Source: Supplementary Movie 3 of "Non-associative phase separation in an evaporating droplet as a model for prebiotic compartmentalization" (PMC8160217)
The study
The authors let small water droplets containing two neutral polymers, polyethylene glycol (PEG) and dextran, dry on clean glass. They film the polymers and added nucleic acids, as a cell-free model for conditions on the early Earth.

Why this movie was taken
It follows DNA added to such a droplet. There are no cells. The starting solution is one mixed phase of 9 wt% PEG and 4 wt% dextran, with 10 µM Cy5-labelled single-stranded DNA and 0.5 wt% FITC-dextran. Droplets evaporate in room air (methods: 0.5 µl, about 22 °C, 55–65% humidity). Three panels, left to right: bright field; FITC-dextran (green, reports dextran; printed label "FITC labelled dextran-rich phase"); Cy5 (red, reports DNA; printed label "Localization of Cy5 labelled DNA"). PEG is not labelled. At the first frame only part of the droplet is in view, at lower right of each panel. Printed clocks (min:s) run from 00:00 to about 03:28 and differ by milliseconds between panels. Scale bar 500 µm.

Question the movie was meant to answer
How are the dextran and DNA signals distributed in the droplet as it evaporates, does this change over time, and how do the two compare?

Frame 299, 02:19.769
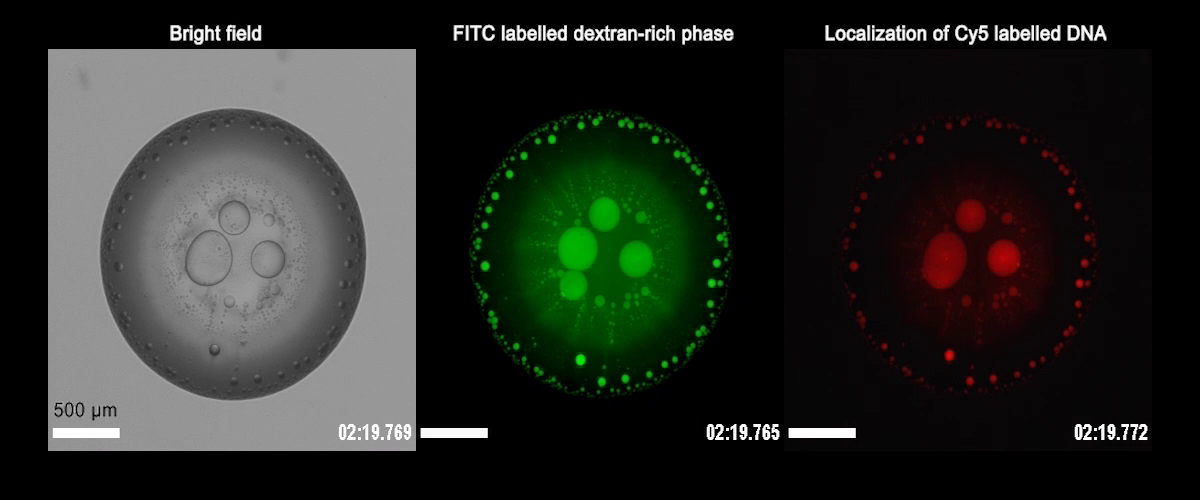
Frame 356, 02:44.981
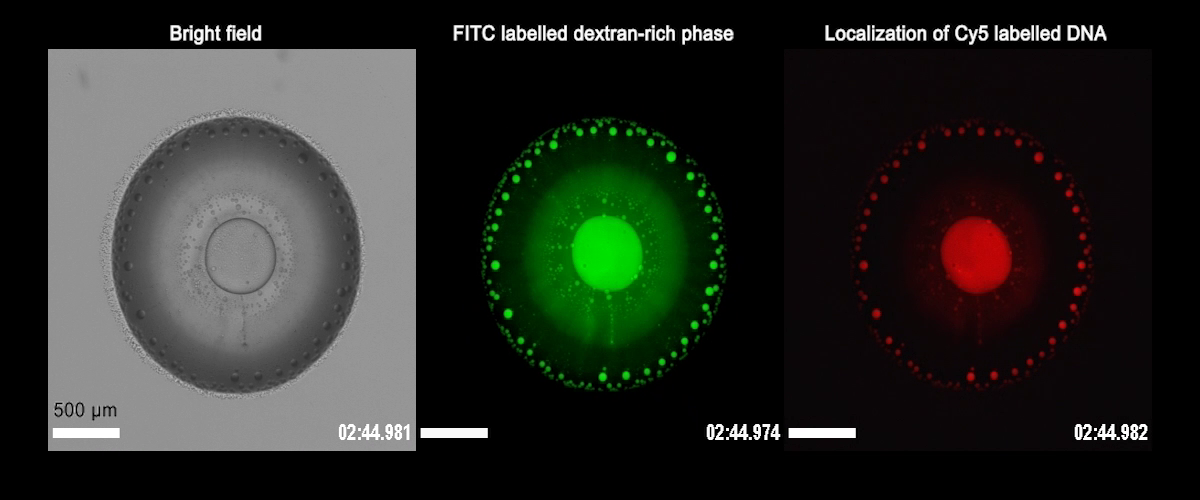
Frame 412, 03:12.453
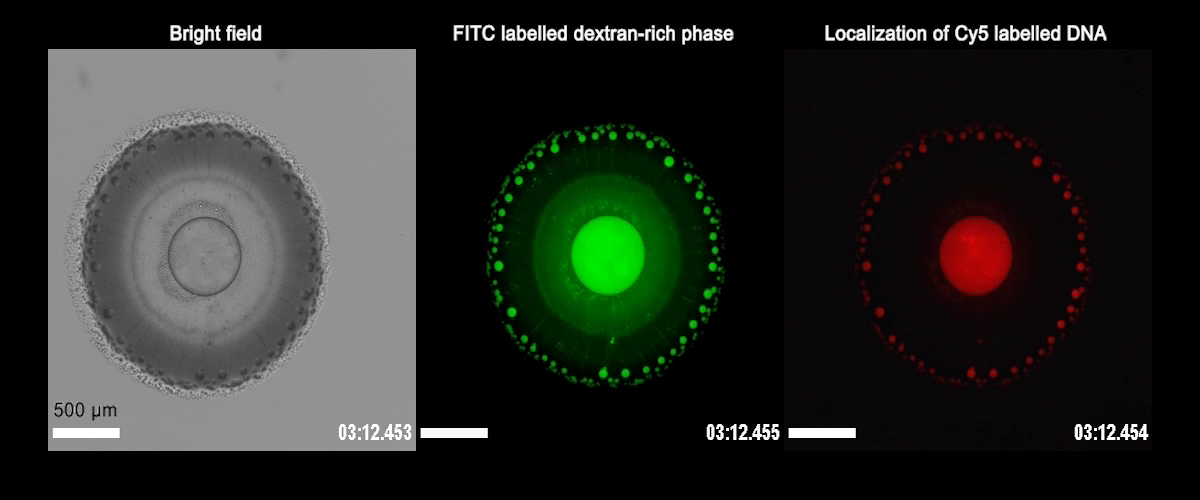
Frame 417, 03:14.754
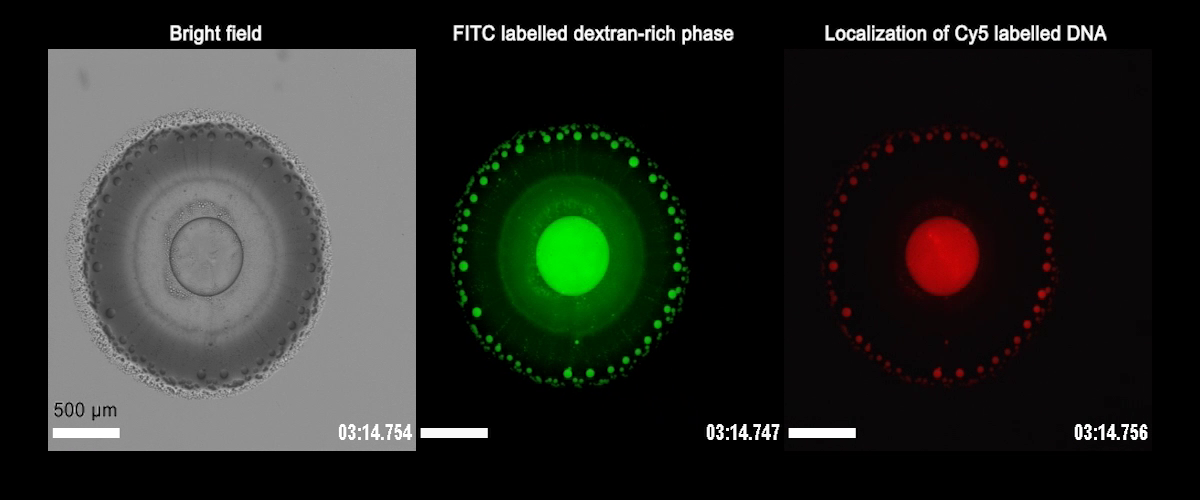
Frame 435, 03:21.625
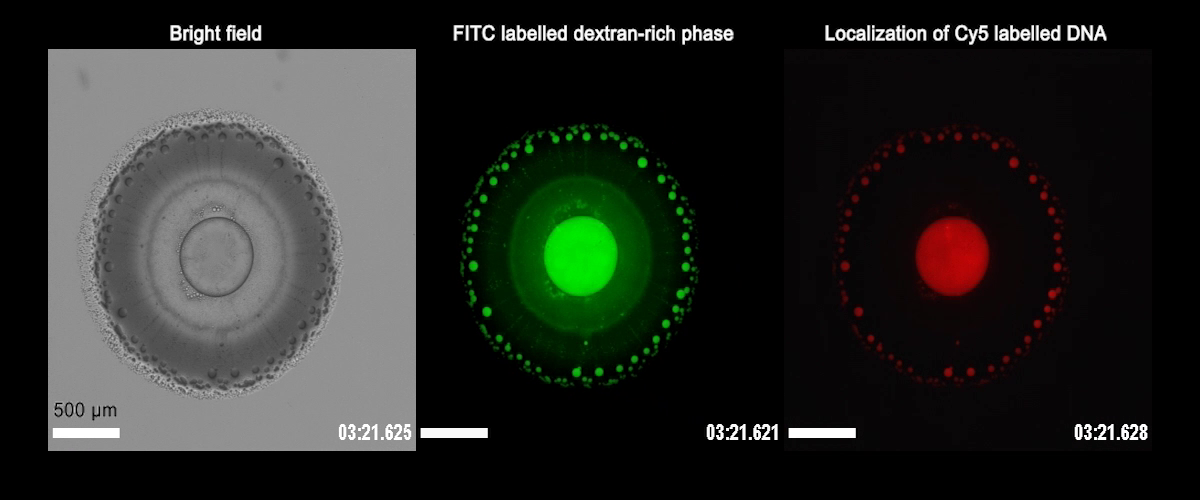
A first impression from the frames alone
Fusing domains carry different DNA loads, and the DNA boundary outlives the fusion. Seen in frames: before contact, the smaller body is brighter in Cy5-DNA than the larger one although their dextran signals are similar (296–321). At frame 334 bright field shows one outline, yet DNA shows two parts separated by a curved internal line, which mostly fades over about 10 s. Inference: dextran-rich compartments in one droplet probably do not share a common DNA concentration, so each may keep a chemical history until fusion and internal flow mix it. For prebiotic models, this would mean evaporation makes a population of distinct compartments and then recombines them. Illumination bias toward that side is a rival explanation, but a fixed bias would not readily make a sharp curved boundary inside one body.

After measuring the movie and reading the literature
Merging droplets keep separate DNA loads for seconds
In one filmed drying polymer drop, dextran-rich droplets on the side of an unevenly mixed patch of DNA held more DNA than those opposite, and in the one clearly unequal fusion measured the DNA stayed on its own side of the merged droplet for several seconds before spreading.

What is not tested comes first. Only one drop with Cy5-DNA is available, with no flat field, no premixed repeat and no z-stack, so the cause of the unequal loading cannot be proved from these files.

What is seen is clear. As the drop dries, dextran-rich domains collect DNA, drift inward and fuse. Just before the last fusion the right-hand domain has Cy5 181-195 against 148-154 in the larger one, while its FITC is slightly lower. Bright field then shows one outline, but Cy5 shows a bright cap behind a curved edge that turns, smears and nearly vanishes in about 10 s. Right/left Cy5 falls from 1.28 to about 1.10 and finally 1.04, while FITC stays at 0.96-0.98. That is 1 of 1 clearly unequal fusion measured; 2 of 2 fusions between similar neighbours show no lasting edge by eye.

A fixed lighting bias cannot make a moving edge, but the ratio never reaches 1 and up to about 10% of bias may remain. The timing rests on about five images, and the channels lag at the instant of fusion.

The inequality most likely began with incomplete mixing. A DNA streak, much weaker in dextran, lies on that side at 9-37 s. Domains there have 1.5-2.1 times the Cy5/FITC of the opposite side in 18 of 19 images at frames 96-184. Pinned rim droplets keep the pattern to the end. Against this, the best-fit direction is 10-30 degrees off the streak and the pattern fits poorly late on. The wider idea, that evaporation itself makes distinct compartments, is therefore not supported by this movie.

Other movies divide evenly. Inner edges appear in Movies 4 and 5, whose mixtures were prepared before pipetting, but without a dextran reference. Movies 2 and 6 lack sharp edges.

Fig. 3 prints the streak and the brighter domain, skips the fusion, and the passages read do not discuss either; the model omits exchange by coalescence. Jia and colleagues found RNA exchange within seconds in small dextran/PEG droplets. Slower exchange in much larger domains is expected physics. What remains is a clean single example of short compartment memory without a membrane, and a caution that one partition ratio does not describe this drop. The decisive test is the same film with premixed DNA, a flat field and a second DNA colour.

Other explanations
1. Uneven Cy5 illumination or detection. About 0.07 as main cause. For: bright side fixed in the field; residual Cy5/FITC gradient of about 8-10% in the mixed body; contrast shrinks toward the centre; the rim pattern is also fixed in the field. Against: too small for about 30% contrast over 40-50 px; a fixed bias cannot make a curved edge that turns and fades while FITC stays flat. May supply about a quarter to a third of the contrast.
2. Two overlapping bodies in z. About 0.05. For: widefield, no z-stack. Against: one outline with no inner contour in bright field and FITC from frame 334.
3. PEG-rich film or inclusions along the fusion plane delaying mixing. About 0.2 as contributor. For: fine dots in bright field and a dark line in Cy5 at 330-336. Against: explains a line, not unequal sides.
4. Evaporation or growth history alone makes loads unequal. About 0.2 as extra contributor in Movie 3. For: Movies 4 and 5, mixtures prepared before pipetting, no large streak seen, yet domains differ. Against: Movies 2 and 6 nearly uniform; Movies 4 and 5 lack a dextran reference, so depth, focus and local transcription are not excluded.
5. Channel time lag. Rejected after frame 334, when all channels show one body.

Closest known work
Nearest opened: PMC4141154 (Jia, Hentrich and Szostak 2014, passages): FRAP shows RNA exchange within seconds between dextran/PEG droplets and bulk, so they cannot keep separate identities. Same polymers and question. Different: resting droplets about 1-75 um. Left as new here: in one drying drop, domains hundreds of um wide keep unequal DNA for over 90 s, and one fusion leaves a DNA edge for about 10 s. Slow exchange at larger size reconciles the two (inference).
PMC8160217 (source, opened): same data, inequality visible but not discussed.
Abstract only, not opened: PMC11338219 (RNA exchange and fusion within minutes erase coacervate identity); PMC4390863 (DNA in PEG/dextran droplets, tweezers fusion); PMC10638323 (mixing after coalescence in levitated drops).

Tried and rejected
Fixed field bias as sole cause (internal control: the mixed body and FITC at the same place); z-overlap; saturation; channel lag; frame blending (held images sampled). Edge-gradient metric: uninformative, not used. Late cosine fits (frames 238-296): weak, not relied on. Mass conservation by merged mean: only weakly consistent, since Cy5 drifts 160-187 between later images. Two similarly loaded fusions served as within-movie negatives, by eye only.

